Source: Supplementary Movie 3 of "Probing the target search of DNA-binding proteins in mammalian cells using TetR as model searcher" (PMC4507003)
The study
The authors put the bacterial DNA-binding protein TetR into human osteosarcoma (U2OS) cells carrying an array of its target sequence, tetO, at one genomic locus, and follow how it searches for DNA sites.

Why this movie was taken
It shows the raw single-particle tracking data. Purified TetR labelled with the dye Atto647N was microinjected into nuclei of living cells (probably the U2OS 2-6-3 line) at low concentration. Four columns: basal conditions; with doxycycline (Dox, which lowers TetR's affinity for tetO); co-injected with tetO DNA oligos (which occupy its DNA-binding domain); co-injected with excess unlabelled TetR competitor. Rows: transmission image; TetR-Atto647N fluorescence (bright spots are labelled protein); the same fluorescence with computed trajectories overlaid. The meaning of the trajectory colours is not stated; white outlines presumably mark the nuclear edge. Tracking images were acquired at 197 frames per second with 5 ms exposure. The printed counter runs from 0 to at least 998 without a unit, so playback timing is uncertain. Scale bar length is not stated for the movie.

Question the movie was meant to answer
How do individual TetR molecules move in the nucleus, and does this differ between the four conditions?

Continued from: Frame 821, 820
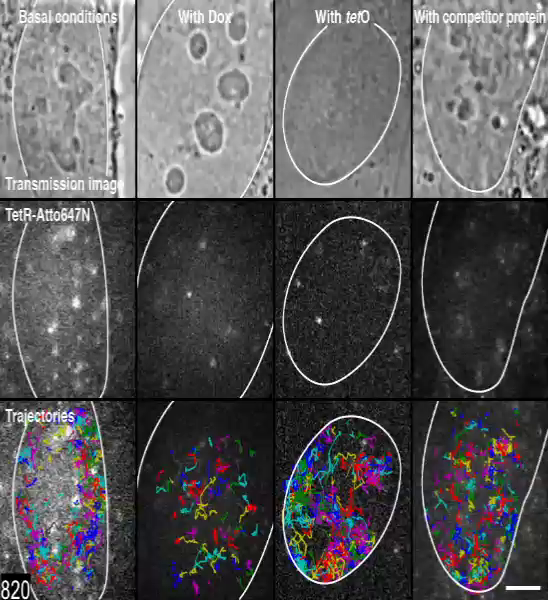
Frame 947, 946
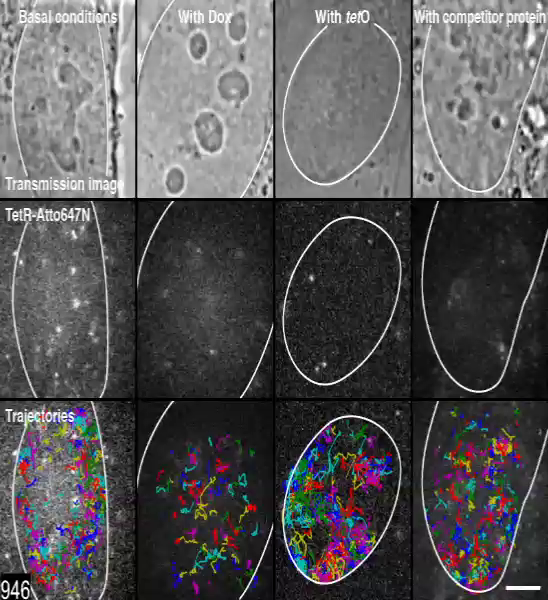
TetR in the basal nucleus keeps its focus right of the centre for the whole interval, now about 340 counts at one site, roughly 1.7 s if these are camera frames. It stretches upward near 884 but re-forms at the same site. A locally held assembly fits well: dimers on the tetO array or an immobile aggregate, which only a tetO marker could separate. The neighbour nearer the centre, by contrast, fades near 865 and a spot appears slightly to the right by 885, then holds there. By the left edge, a spot seen from about 863 ends with a compact knot of track, as for slowed TetR.

With Dox, spots appear at different places at nearly every look and add little track. With tetO oligos, where few spots are left, one seems to creep upward from 905, suggesting sluggish movement. With competitor, a ring-like patch stays fixed from about 880, probably a slow or stuck emitter out of focus.

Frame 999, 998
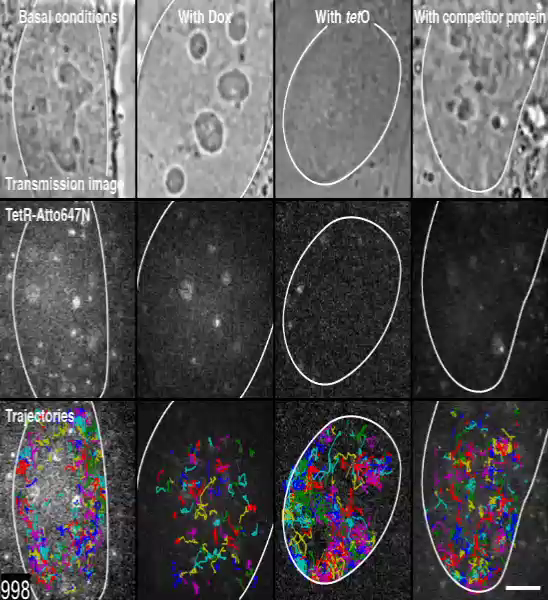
TetR in the basal nucleus keeps its focus right of the centre to the end, now roughly 390 counts or 2 s if these are camera frames. It does not visibly dim while most other spots have been lost, and it looks broader than the single held spots, so it probably carries several dyes. That strengthens local retention of an assembly, on the tetO array or in an immobile aggregate. The spot nearer the centre holds until about 986, then goes within a few counts. A bright cluster higher up, by contrast, shifts toward the left edge and blurs into a ring, as if moving sideways and in depth.

With Dox, TetR is almost invisible near 956; a compact spot then appears right of centre and barely drifts to the end, while a ring-like patch beside it seems to move upward. With competitor, the fixed ring-like patch fades after about 972, but a low spot near the nuclear edge stays, so some TetR is held there too. TetR with tetO oligos lingers near the left edge.

Roaming and retained TetR coexist in all four nuclei. That fits diffusion interrupted by contacts of varied length, but any treatment difference needs quantified tracks.

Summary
TetR is a bacterial repressor dimer that grips tetO tightly. Elsewhere in a human nucleus it probably diffuses and makes brief, weak chromatin contacts. Labelled TetR was already dispersed at clock 0. By 4–26, some molecules roamed while others jittered locally, and both behaviours continued in every nucleus. Most spots turned over within tens of counts (5 ms each if counts are camera frames), but some stayed in place far longer: basal, about 76–250 and 608–998; Dox, about 140–235 and 430–636, plus a fixed ring-like patch about 135–645; tetO oligos, about 46–232 and 300–750; competitor, about 80–502. Several ended in one step, as when a single dye bleaches or a molecule leaves quickly. The late basal focus, broad and undimmed, could be the tetO array or an immobile aggregate; earlier foci above the centre moved or dispersed. Spots in the central nucleus fell from about 33 to 13 (basal), 19 to 5 (Dox), 10 to none (tetO oligos) and 30 to 2 (competitor), probably mainly through bleaching.

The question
Partly. TetR moves heterogeneously: long angular paths, confined tangles and nearly immobile spots coexist. The study's companion single-trajectory movie likewise displays fast, intermediate and slow classes. Retention for about 1 s or more occurred in all four nuclei, so no treatment visibly abolished it, although aggregates or stuck protein could mimic binding. Whether the conditions differ is not answered. With tetO oligos, paths looked longest and densest; competitor tracks looked mostly short; Dox tracks were few. Sparse spots link more easily, dose and display contrast vary, and there is one nucleus per condition. Step-length distributions and bleaching-corrected bound lifetimes from many cells are needed.

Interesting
First, if the panels are registered, the held low Dox spot (140–235) and the fixed Dox ring (135–645) lay at the edges of two different presumed nucleoli, and two spots at 998 overlie such bodies. Dense nucleolar borders or rDNA chromatin might slow TetR, but the ring could be stuck protein out of focus. Low confidence; test by tracking with a nucleolar marker and comparing dwell times inside, at the edge and outside.

Second, basal tracks avoid part of the nuclear interior (442, 998). A compartment excluding TetR is unlikely: bright clusters pass there, and one spot held about 76–250 gained almost no track, so haze or the tracking settings probably hide molecules. Moderate confidence; test with lower dose and an inert labelled protein.

Third, labelled spots lie outside the basal outline at 998. TetR might leak through nuclear pores, since a dimer of roughly 47 kDa is near the often cited 40–60 kDa passive threshold [PMC9437005], but two outside positions are occupied for most of the movie, which favours injection residue or stuck protein. Spots outside: confident; export: low. Test by photobleaching the nucleus or cytoplasm.

